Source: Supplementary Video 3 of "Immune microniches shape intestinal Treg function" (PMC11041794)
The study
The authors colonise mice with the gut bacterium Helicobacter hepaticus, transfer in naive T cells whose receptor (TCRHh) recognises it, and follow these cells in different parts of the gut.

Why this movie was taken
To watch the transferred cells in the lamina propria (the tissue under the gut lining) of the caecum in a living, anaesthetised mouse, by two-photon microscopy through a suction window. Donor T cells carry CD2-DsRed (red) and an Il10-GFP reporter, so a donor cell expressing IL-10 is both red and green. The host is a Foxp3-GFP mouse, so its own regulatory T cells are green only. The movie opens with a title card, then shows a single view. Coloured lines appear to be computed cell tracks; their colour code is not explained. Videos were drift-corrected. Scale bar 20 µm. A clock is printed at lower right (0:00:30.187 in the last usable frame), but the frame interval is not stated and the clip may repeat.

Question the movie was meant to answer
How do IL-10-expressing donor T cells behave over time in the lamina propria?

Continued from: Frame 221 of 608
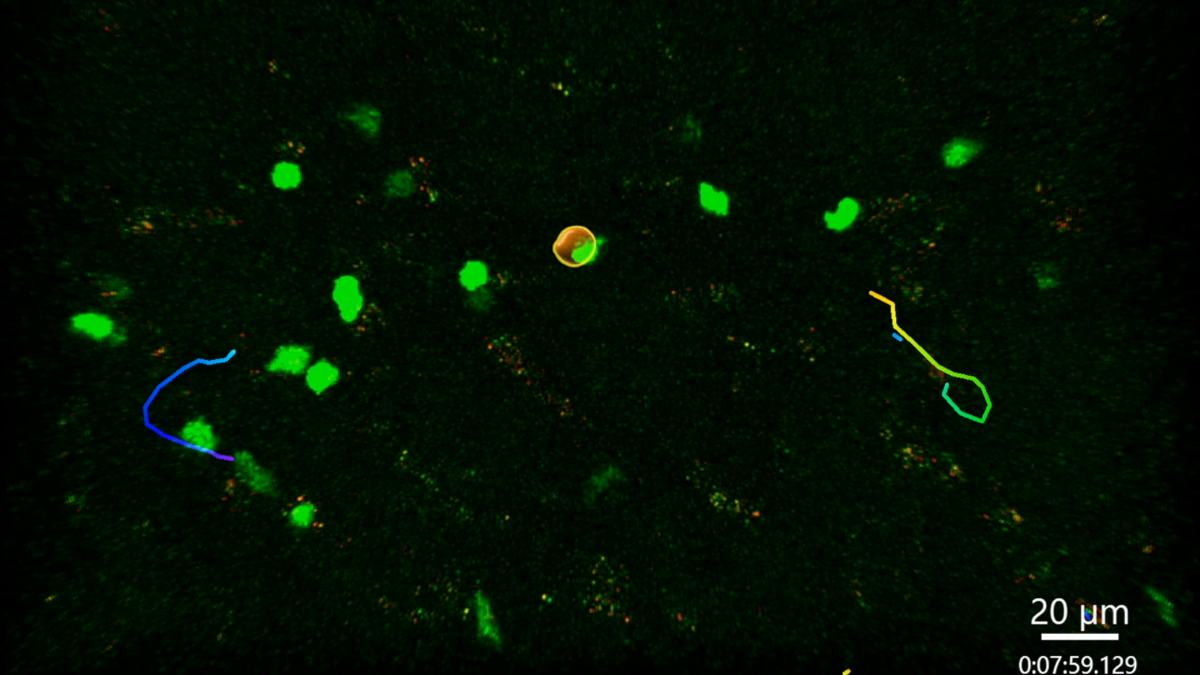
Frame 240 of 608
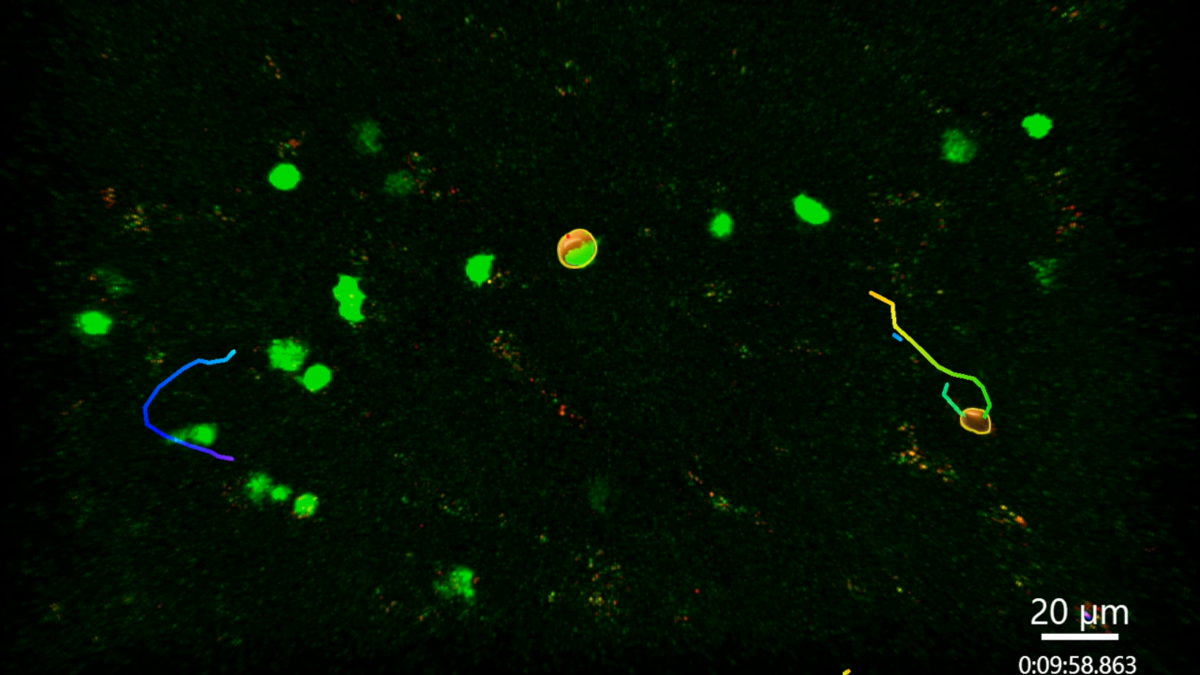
The third donor T cell has come back into view and is crawling along a loop, while the central donor stays anchored. The faint DsRed that had been slipping along reaches the start of the loop at 7:59, just before the cell is marked again at 8:29, so this is probably the same cell rising back into the imaged depth. It then rounds into a small profile by 8:59, stretches into a dumbbell by 9:28 and swells into a broad oval by 9:58. The dumbbell could reflect actin-led advance through a tight gap in the matrix, though part of the cell may have lain out of depth. It covers about 13–14 µm in 90 s, fastest while stretching. It has no bright GFP, so any Il10 expression is low.

The central donor forms and withdraws a blunt point with only about 1 µm of net shift. By 9:58 the GFP lies mostly within its outline, but still sits to one side of the DsRed, so overlap with an adhering GFP cell remains the better reading.

Several GFP-only cells now crawl about 7–11 µm in two minutes, while others stay local, so slowness is not general to the presumed host regulatory T cells.

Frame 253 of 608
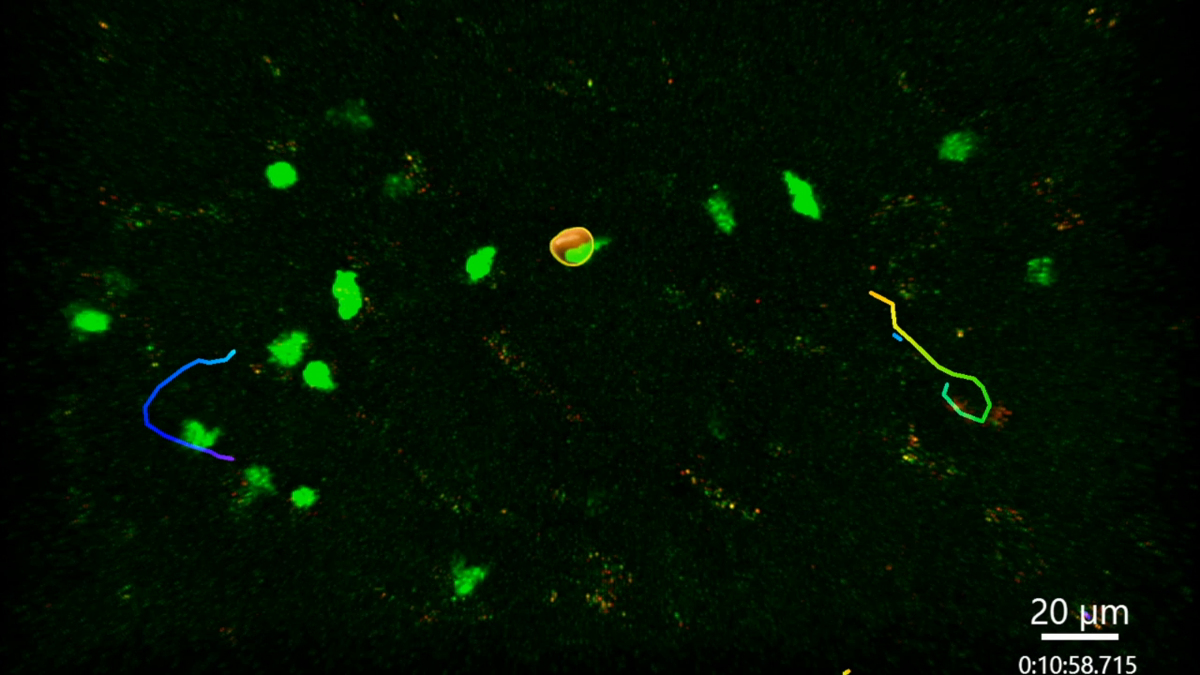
The third donor T cell slows at the bend of its loop and then partly drops out of view, probably by changing depth. Its DsRed surface moves only about 1 µm and flattens by 10:28. By 10:58 the surface is gone, leaving two faint DsRed patches about 11 µm apart. These could be the ends of one stretched cell whose middle lies out of depth, or two separate cells. The continuing track suggests it will be detected again. It still shows no bright GFP.

The central donor keeps its position to within about 2 µm, but a thin GFP process again extends beyond its surface on the side opposite its slight shift. The bright GFP body at the base of this process also bulges past the donor's DsRed, and the process carries no DsRed. A uropod should contain the donor's own DsRed, so a touching GFP cell reaching away from the donor fits better.

Among GFP-only cells, one elongates and advances about 5 µm, another stretches and dims, and one at the far edge leaves view by 10:28. The rest stay local.

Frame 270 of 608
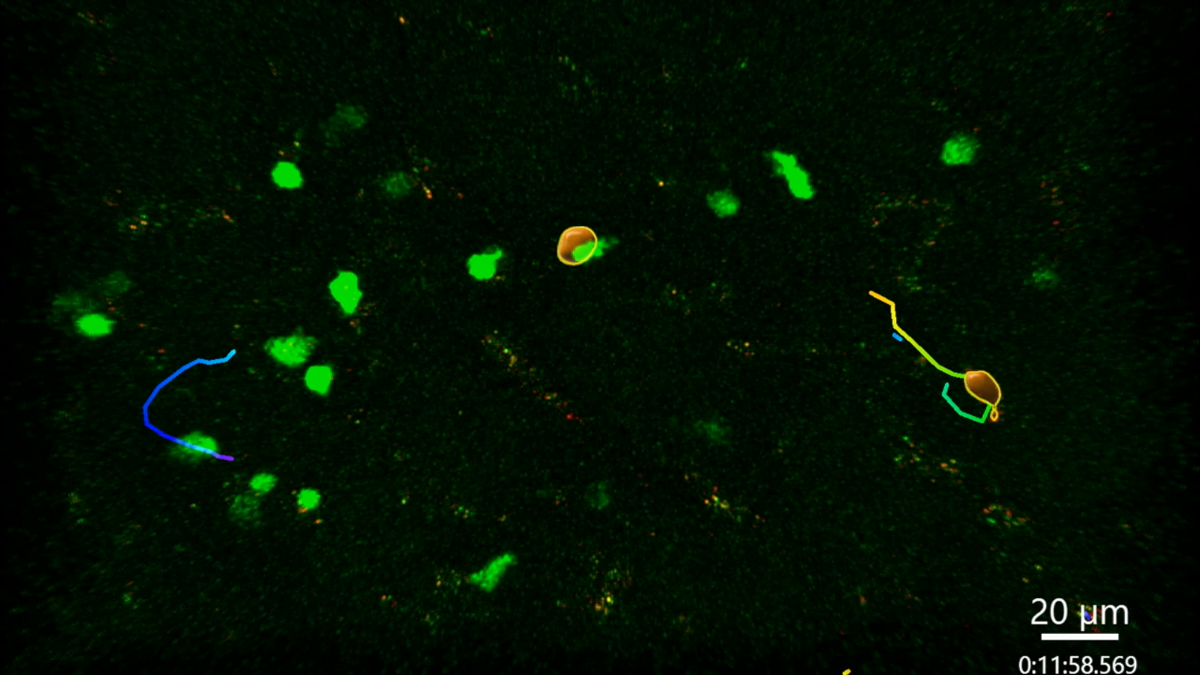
The third donor T cell has resumed its crawl and rounded the bend of its loop. By 11:28 it is marked again as a two-lobed body between the earlier DsRed patches, which favours one stretched cell, partly out of depth, over two cells. By 11:58 it has advanced about 5 µm as a broad oval with a small knob behind. A forward lobe filling as the rear empties fits actin-led advance and uropod contraction, so the slowdown was probably a pause while turning. It still shows no bright GFP.

The central donor flattens and rounds again, but its roughly 1 µm shift matches that of several neighbours and is probably residual tissue motion. The GFP process persists and thickens although the donor makes no net advance away from it, and bright GFP now overlaps only about a third of the donor's DsRed. Both point to a touching GFP cell that is gradually shifting off the donor.

Two GFP-only cells crawl about 5–6 µm while lengthening or bending, another rounds up, and most stay local.

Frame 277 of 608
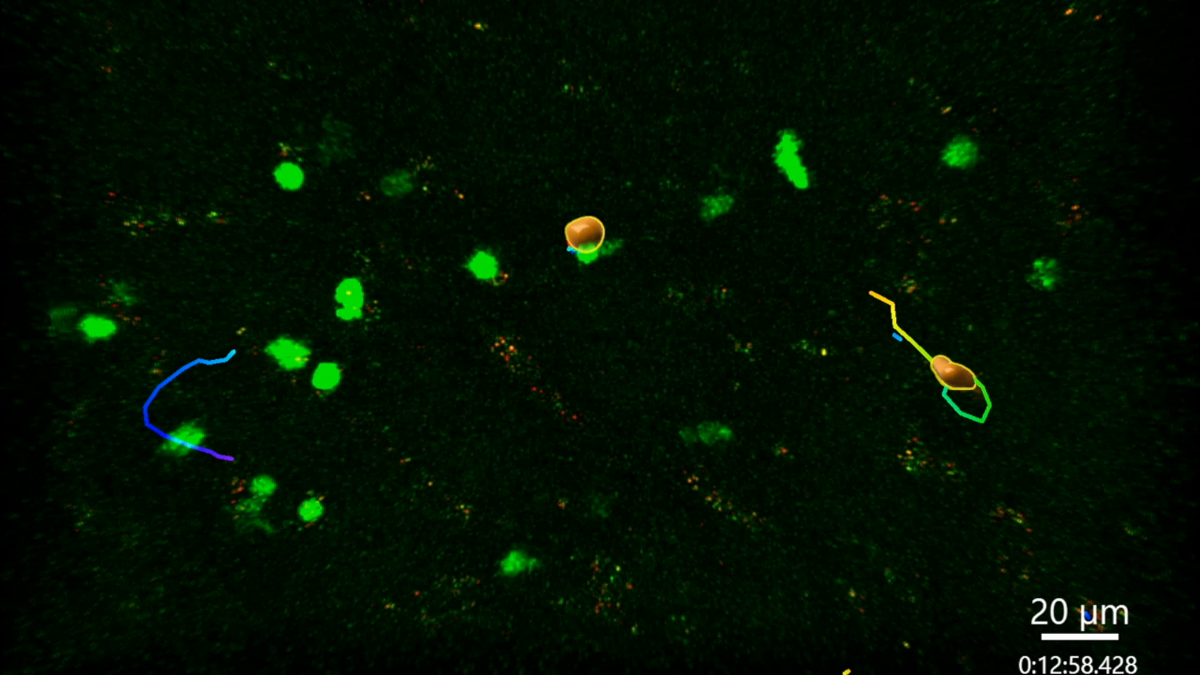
The third donor T cell has nearly closed its loop, so it is retracing local ground rather than patrolling straight through. It covers about 8 µm in the minute: the trailing knob is gone by 12:28, the body compacts, and by 12:58 it has stretched behind a narrow leading lobe, within a few micrometres of the track's start. This fits rear contraction followed by a new actin-led extension, and it still shows no bright GFP.

The central donor T cell slides about 3–4 µm, briefly tapering toward its direction of travel, while its nearest neighbours hardly move, so this is real movement. The bright GFP body and its process stay behind, and by 12:58 less than a tenth of the donor's DsRed is overlapped by bright GFP. A donor's own Il10-GFP would have travelled with its cytoplasm, so the GFP belongs to a separate cell, presumably a host regulatory T cell that had been lying against or over the donor. What is left within the donor is a weak GFP-channel signal, too faint to say whether it expresses Il10.

One GFP-only cell advances about 6 µm in the first 30 s while shortening, then rounds up and stalls. Most others reshape locally.

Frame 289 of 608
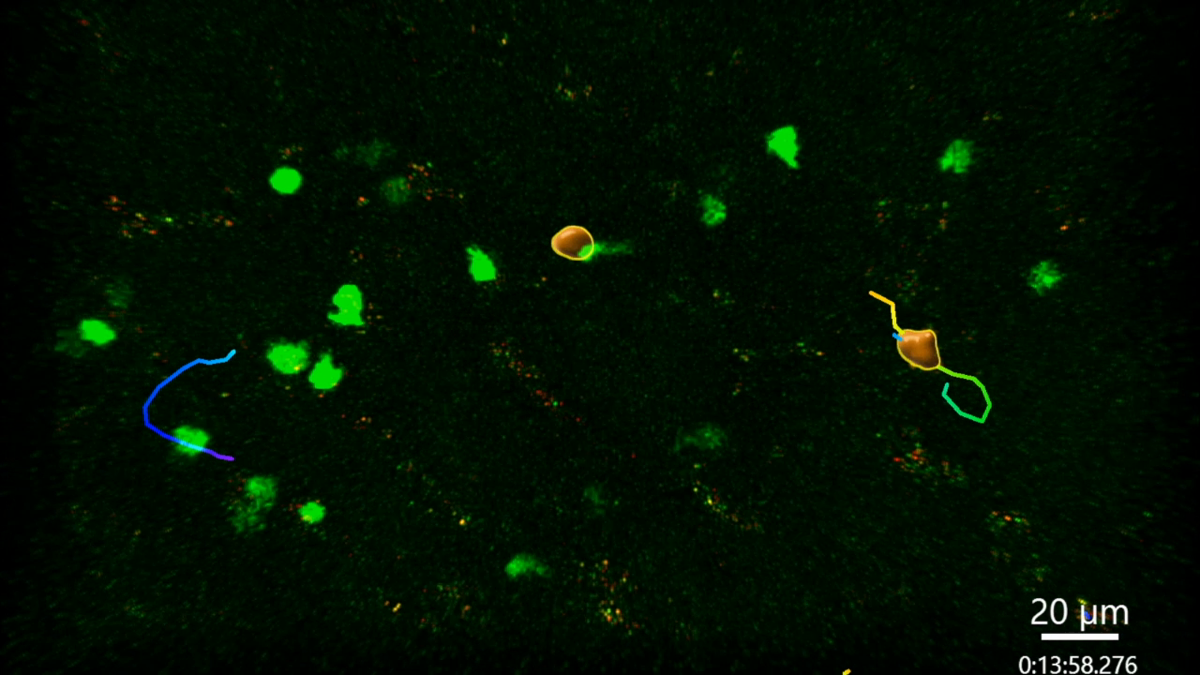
The third donor T cell has left its loop and is crawling straight out of it, back along the route by which it came. It covers about 11 µm in the minute, somewhat faster in the second half: its narrow leading lobe fills and broadens while the rear tapers, as expected of actin-led advance with the uropod drawn in behind. It is now about 5 µm from where it was marked at five minutes, so the loop was the far end of an excursion of almost 30 µm. It still shows no bright GFP.

The central donor T cell slides 3–4 µm back toward its starting position, more than most neighbours. The GFP body lies under the edge of its outline again, with a thin process extending behind, but overlaps only about a sixth of the donor's DsRed. The donor has come back against the GFP cell rather than carrying it along, while the tip of the process reaches farther away. Two cells still touching, or close in depth, would look like this.

One elongated GFP-only cell bends, then pulls in its far end to form a wedge, shifting about 4 µm; most others stay local.

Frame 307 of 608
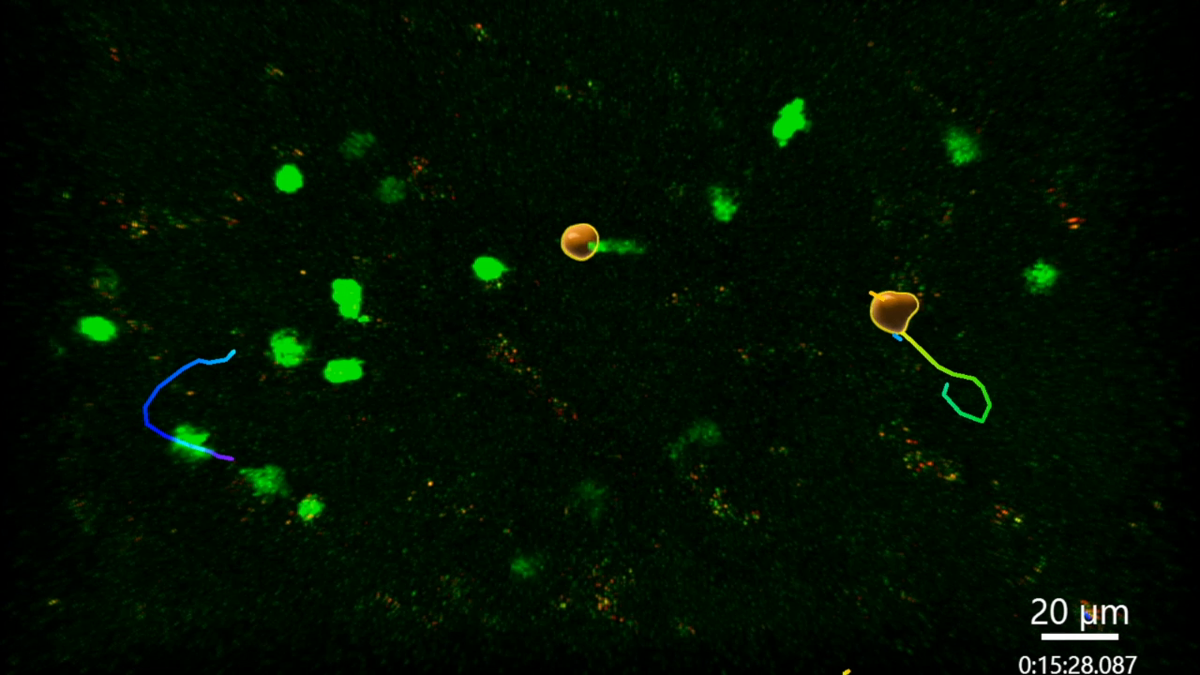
The third donor T cell keeps crawling away from its loop, but in steps rather than a steady glide. It covers about 11–12 µm in 90 s: little net movement at first while it stretches, roughly 7 µm as its front broadens, then about 4 µm as the rear draws in and it veers. This suggests alternating actin-led extension and rear contraction. It passes back through the place where it was marked nine minutes earlier and continues beyond it, so it surveyed a patch of tissue and then moved on. It still shows no bright GFP, so its mobility cannot stand for strongly Il10-expressing cells.

The central donor shifts about 2 µm, much of it shared with its neighbours and so perhaps tissue motion. By 14:28 the GFP body lies wholly beside its DsRed, stretched into a cell about 15 µm long whose tip points away. The GFP cell is probably crawling off by its own actin-driven front, its rear still touching the donor in projection.

One GFP-only cell extends its front before its rear follows, moving about 7 µm; one of the formerly touching pair flattens and shifts about 5 µm. Most others stay local.

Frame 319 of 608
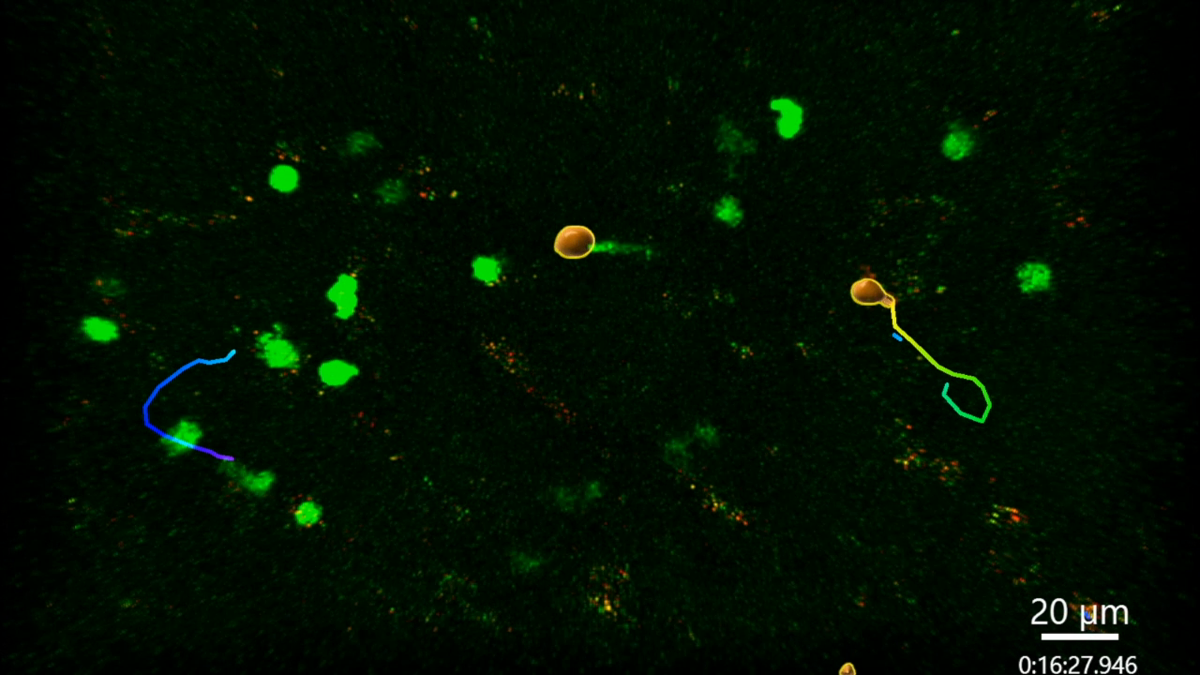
The third donor T cell turns and crawls further from its loop, again extending before it relocates. Its centre shifts only about 2–3 µm in the first 30 s as a blunt lobe forms on the side it will move toward, then roughly 6–7 µm as the body compacts ahead of a narrow tail. This fits actin pushing out a new front before myosin contracts the rear into a uropod. Its outline shrinks, with faint DsRed just beyond it, so part of the cell may be leaving the imaged depth. It still shows no bright GFP.

The central donor shifts less than 2 µm, similar to some GFP-only neighbours. The neighbouring GFP cell stays against it at one end but becomes thinner and slightly longer, as a cell would if its front advanced while its rear held on.

Nearby GFP-only cells remain local: one changes from ragged to hooked and another rounds up. A dim GFP-only cell beside them brightens, probably rising into depth. Elsewhere a flat GFP signal appears at one time point only, perhaps a cell passing in blood.

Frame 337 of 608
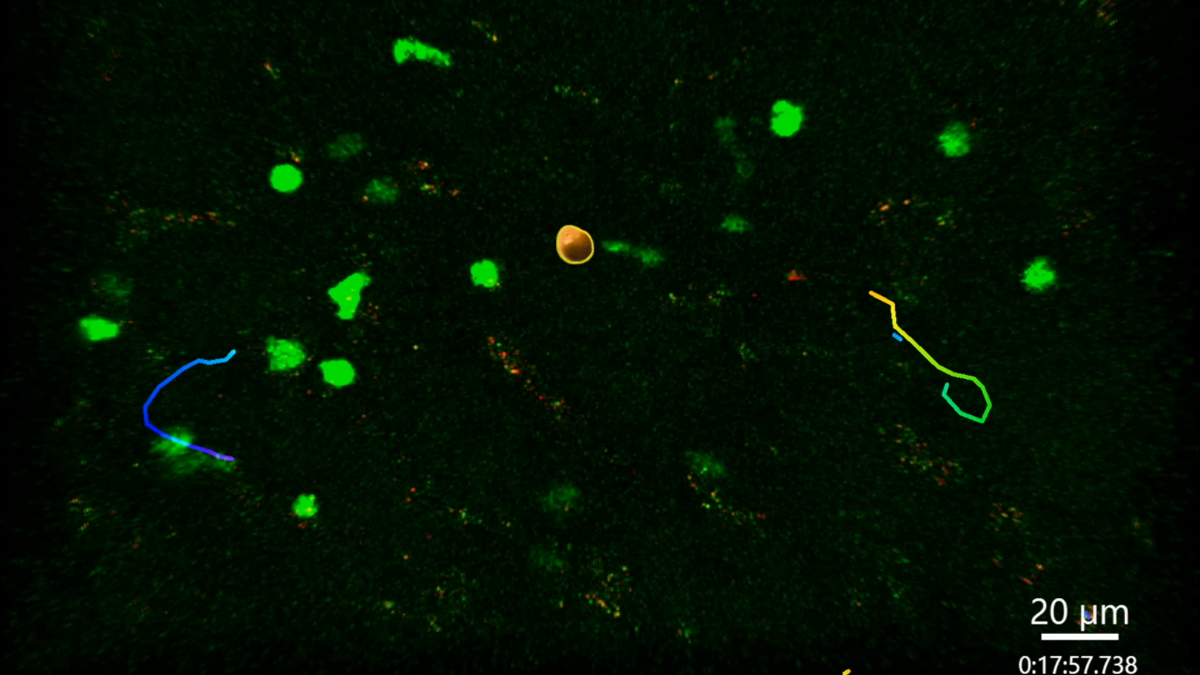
The third donor T cell has probably crawled out of the imaged depth. Its marked surface is gone by 16:57, leaving an elongated DsRed smear just ahead of the track's end; this is nearly lost by 17:27. A small DsRed patch by 17:57, about 19 µm further along its heading toward the central donor, may be the same cell, but the gap prevents a firm link. It never showed bright GFP.

The central donor rounds up with less than 1 µm of net shift. The GFP cell beside it brightens toward its far end, then parts by 2–3 µm from the donor's outline by 17:57, its tip advancing about 3 µm. Front advance followed by release of the rear fits a separate cell crawling off, which ends many minutes of overlap or contact. With it gone, only a weak GFP-channel signal remains in the donor, no stronger relative to DsRed than in the mobile donors, so strong Il10 expression is unlikely and low expression is undecided.

The former neighbour's elongated GFP partner fades and shortens toward it, through retraction or a depth change. A bent GFP-only cell appears at the far edge by 16:57 and stays, so it is less likely to be passing in blood.

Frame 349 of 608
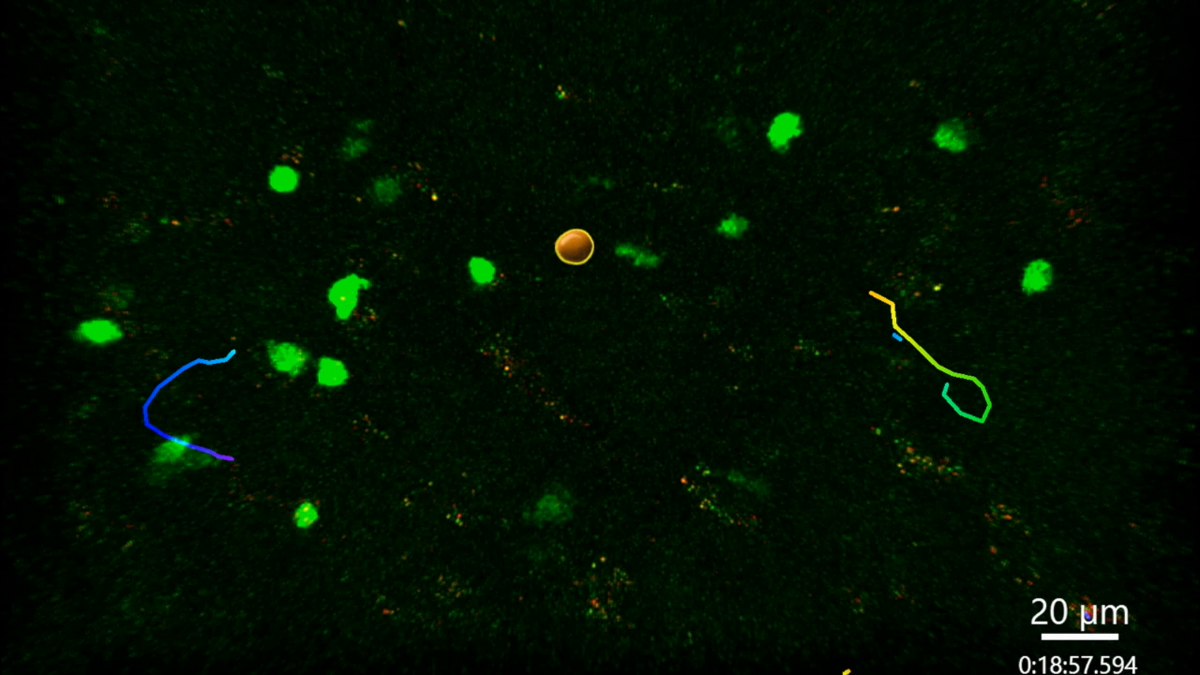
The thin GFP cell beside the central donor T cell now behaves like an independent cell. The donor rounds with less than 1 µm of net shift, while its neighbour appears as two beads by 18:27 and gathers into one ragged body by 18:57. The far tip stays put as the near end draws in, widening the gap from about 2.5 to 6 µm. Rear contraction could do this, or a thin process could have left the imaged depth. With no connection visible, this GFP cannot establish Il10 expression in the donor.

The DsRed patch proposed as the third donor is gone by 18:27, so that link remains unsupported.

The far-edge GFP-only cell straightens into a rod, then vanishes by 18:57. Its abrupt loss weakens my earlier inference from its stay: it could have paused in a small vessel or crawled out of depth. A dim GFP-only cell probably moves about 12 µm while fading, whereas most others reshape locally.

